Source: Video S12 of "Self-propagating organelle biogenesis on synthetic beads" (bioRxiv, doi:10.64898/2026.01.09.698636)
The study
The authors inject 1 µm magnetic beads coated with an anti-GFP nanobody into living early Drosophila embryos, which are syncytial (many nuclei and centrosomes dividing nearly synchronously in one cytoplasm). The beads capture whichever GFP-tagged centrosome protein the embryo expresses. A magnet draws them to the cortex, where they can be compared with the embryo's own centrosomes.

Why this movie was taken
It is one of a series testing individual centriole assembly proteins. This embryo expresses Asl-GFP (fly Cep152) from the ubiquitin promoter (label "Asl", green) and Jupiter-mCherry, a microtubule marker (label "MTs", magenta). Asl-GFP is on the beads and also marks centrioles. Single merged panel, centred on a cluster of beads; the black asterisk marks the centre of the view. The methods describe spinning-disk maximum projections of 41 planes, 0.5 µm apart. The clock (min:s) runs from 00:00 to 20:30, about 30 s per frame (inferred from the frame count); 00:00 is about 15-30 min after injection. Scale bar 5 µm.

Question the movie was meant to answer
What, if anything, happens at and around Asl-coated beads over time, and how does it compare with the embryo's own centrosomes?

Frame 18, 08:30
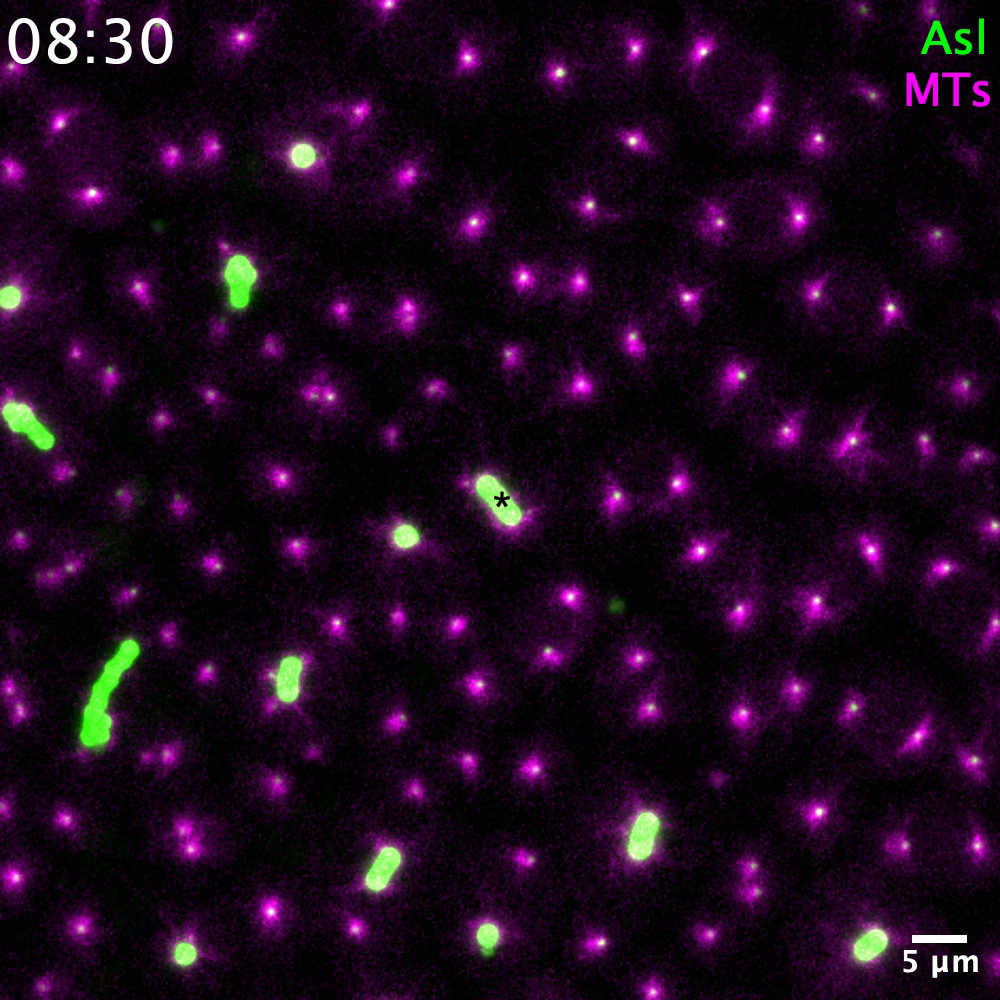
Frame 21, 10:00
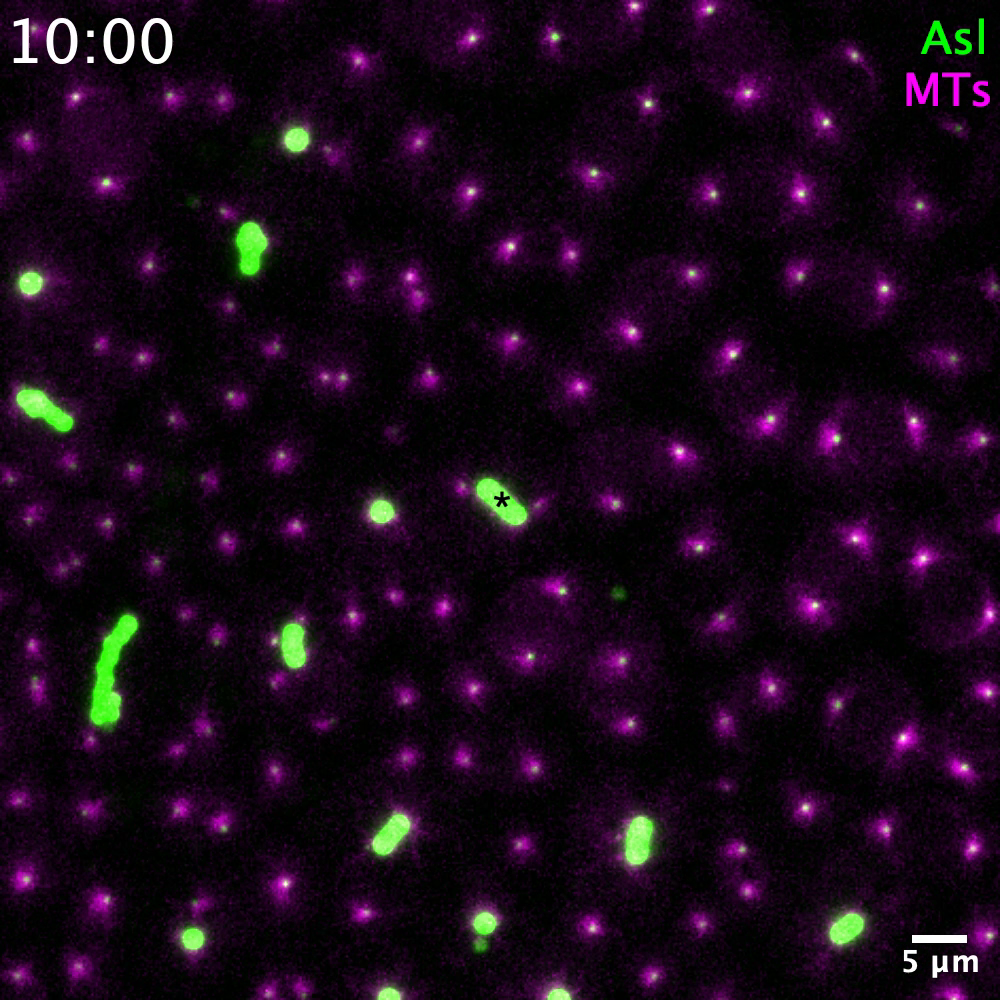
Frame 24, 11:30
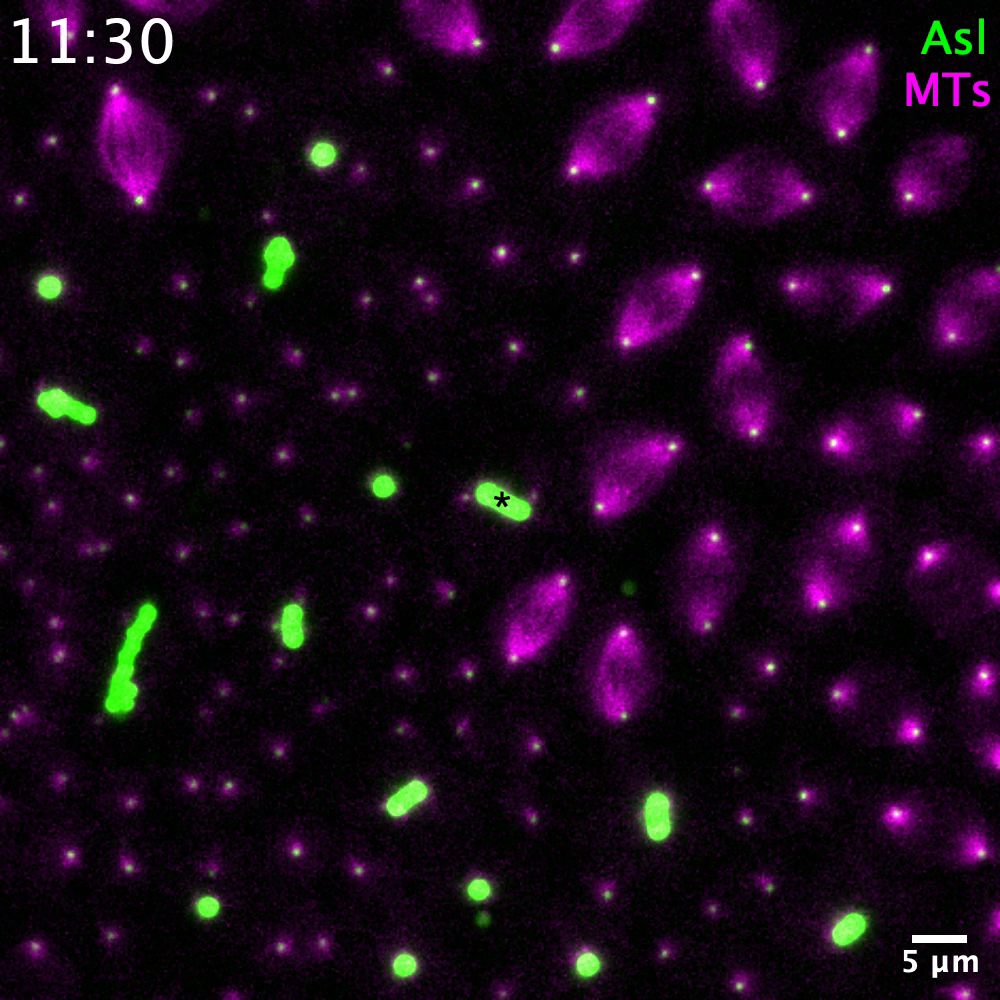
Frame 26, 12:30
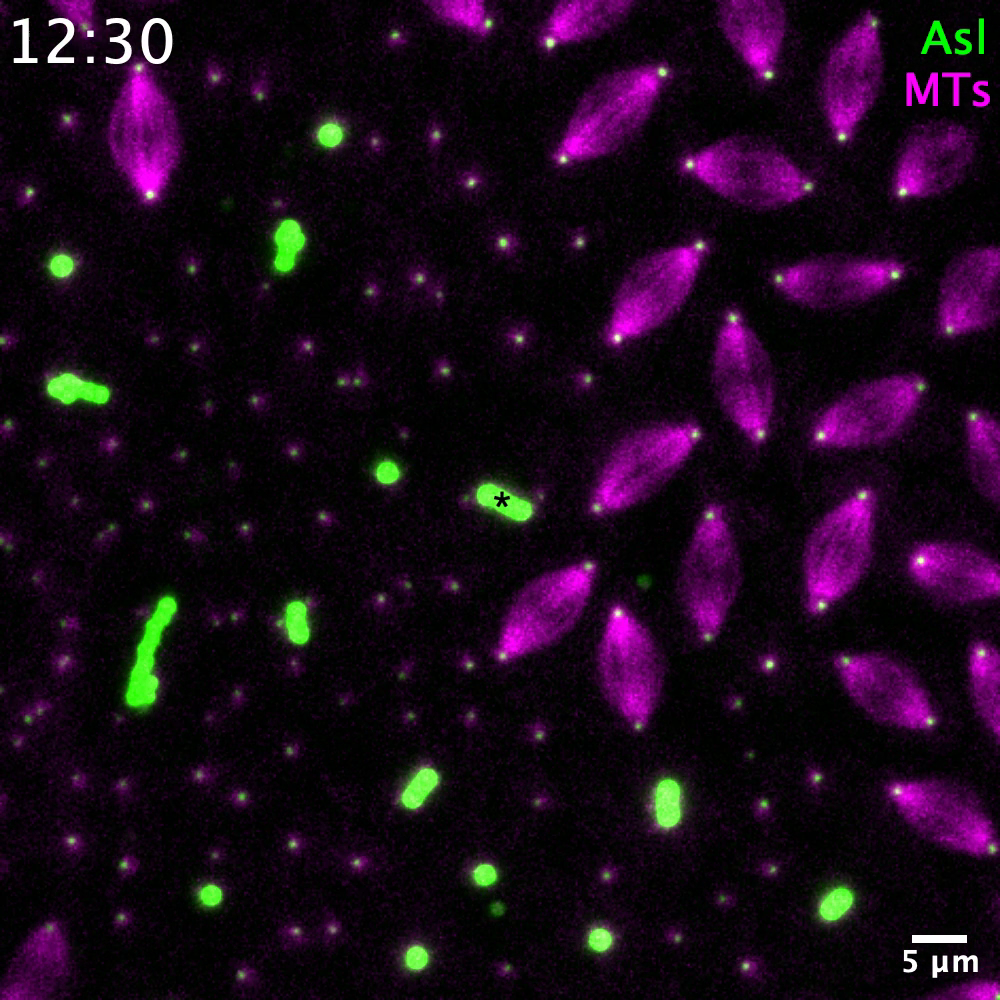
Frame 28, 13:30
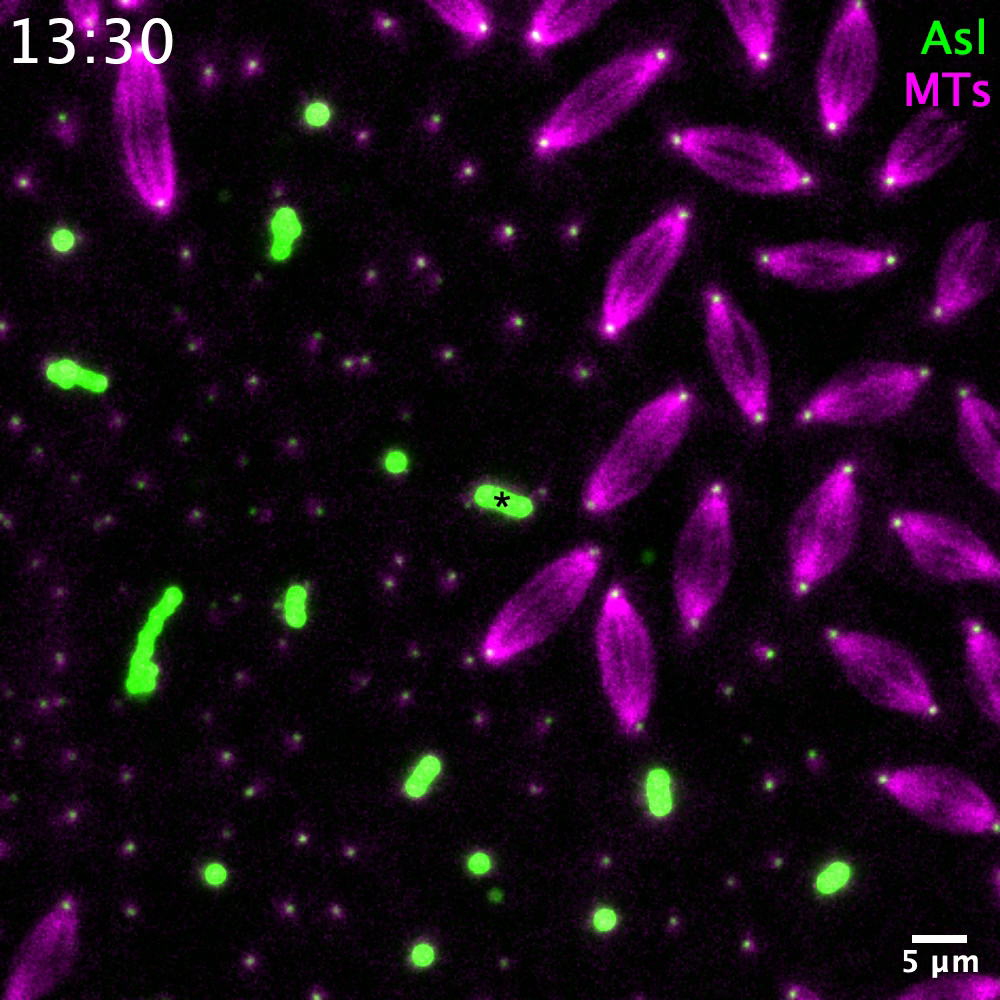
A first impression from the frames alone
Bead-side foci carry Asl while still attached, unlike normal daughter centrioles. Frames: points held on beads from about 08:30 through mitosis are Asl-positive throughout, whereas nuclear centrosomes show single Asl dots until exit and resolve into pairs only around 15:00-15:30. Knowledge: in these embryos daughters gain Asl only as they part from their mothers (PMC4046630). Inference: the dense coat may supply Asl early, or the foci may be whole mother centrioles or Asl assemblies maturing out of order. If they are daughters, the usual block on Asl loading before disengagement is bypassed.

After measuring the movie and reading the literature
Asl dots beside beads before they leave
Small dots containing the centriole protein Asl sit beside the beads through one division before leaving, but the two that could be measured hover clear of the bead, and the authors already say that Asl reaches such particles shortly before they separate.

The decisive test, mother and daughter Asl measured separately at nuclear centrosomes and compared with bead foci, cannot be run on these movies. What follows is limited to one embryo in S12, one bead chain in S20 and one bead in S19.

Normal fly daughter centrioles lack Asl while assembling and gain it at about the time they part from their mothers. The first reader saw Asl dots held at beads from 08:30 through mitosis and proposed that the dense coat overrides this.

The dots are real. Two emerge from the glare of the central chain at 08:00-08:30, two more at the short chain, and the central pair stays until about 14:00-17:00. The central two carry roughly half the Asl of nuclear centrosomes. Nuclear centrosomes are single until pairs resolve at 15:00-16:00.

'Still attached' fails for the two that could be measured: in 20 of 20 measurements they lie 0.64-1.61 µm beyond the edge of the saturated glare. The glare is about 2.4 µm wide around 1 µm beads, so the true gap is probably above 1 µm, against an Asl torus radius near 0.12 µm. They hover; they are not engaged. Against this, one bright short-chain focus merges with the glare throughout and may be on its bead, and the saturated coat hides anything on the surface.

S20 resolves the surface. Bead foci number 0-2 at 06:30-12:30, rise from 13:00, and are released from about 16:30 to 19:00. So Asl does sit on bead-bound foci for 3-5 minutes before release, which supports the first reader's observation, but it arrives as a wave over a constant coat rather than continuously. Summed Asl of endogenous centrioles rises over similar minutes, though with few, partly saturated objects and a noisy baseline; their separation could not be timed. In S19 a Sas-6/Ana2 bead, not directly coated with Asl, also grows Asl protrusions that detach. A direct Asl coat is therefore not required there; secondary Asl recruitment remains possible.

The authors report this. The S20 legend states that SG-Asl is not always present on the bead surface and starts to accumulate at CLiPs shortly before separation, and reads it as ordinary. Asl recruitment is tied to mitosis, with the enabling Sas-4 mark present from late S phase, so a few minutes' lead is no clear breach.

One oddity remains: the two central dots hover with Asl for 6-7 minutes yet do not clearly split at the next exit, while a free particle nearby does. The paper's immature CLiPs could explain this.

Verdict: dots confirmed; attachment not shown in S12; bypass not supported and its mechanism untested; Asl before release is already in the source paper.

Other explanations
1. Attached daughters loaded early by the dense coat, bypassing the block (about 15%). For: S20 foci carry Asl on the surface before release; one S12 short-chain focus is unresolved from its bead. Against: visible gap for 2 of 2 measured foci; in S20 few or no foci carry Asl for about 6 min after a release although the Asl-ALFA coat is constant, then Asl arrives as a wave; the S19 bead, not directly coated with Asl, also makes Asl protrusions before release, although it recruits Asl secondarily. Source of the Asl untested. 
2. Older CLiPs or endogenous centrioles lingering near beads (about 12%). For: 1 dim particle hovers above the S20 chain at 11:00-18:00. Against: the central foci grow out of the chain edge in frames 17-18. 
3. Non-centriolar Asl aggregates from the coat (about 8%). For: no second centriole marker here; some dim particles never duplicate (paper text). Against: foci carry microtubule signal and leave in phase with the nuclear cycle.

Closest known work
Nearest: PMC4046630 (opened, passages). Same embryos and Asl-GFP; daughters start taking up Asl at about the time they separate from mothers at the end of mitosis, and new centrioles are dimmer. Differs: no beads. 
PMC4918730 (opened, passages): Asl is recruited to daughters only during mitosis; the Sas-4 pThr200 mark that enables it is seen from late S phase to late mitosis, so a lead of a few minutes is not a clear violation. Differs: no beads. 
PMC4958303 (not opened, search opening only): Ana1 and Asl in conversion. 
Left as new: only the hovering of 2 Asl-positive foci for 6-7 min in one embryo.

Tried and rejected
Glare or bleed-through as the source of the foci: rejected. Nearest-neighbour pair counting to time nuclear separation in S12: worked, with a peak at both exits. Shape elongation of endogenous centrioles in S20: first version contaminated by text and scale bar, second gave no clear separation time, so the early-or-not comparison with nuclear centrioles failed. Counting foci around all beads: 2-13 per frame, median gap 0.8-1.8 um, but it cannot separate held from passing particles and is not used as support.

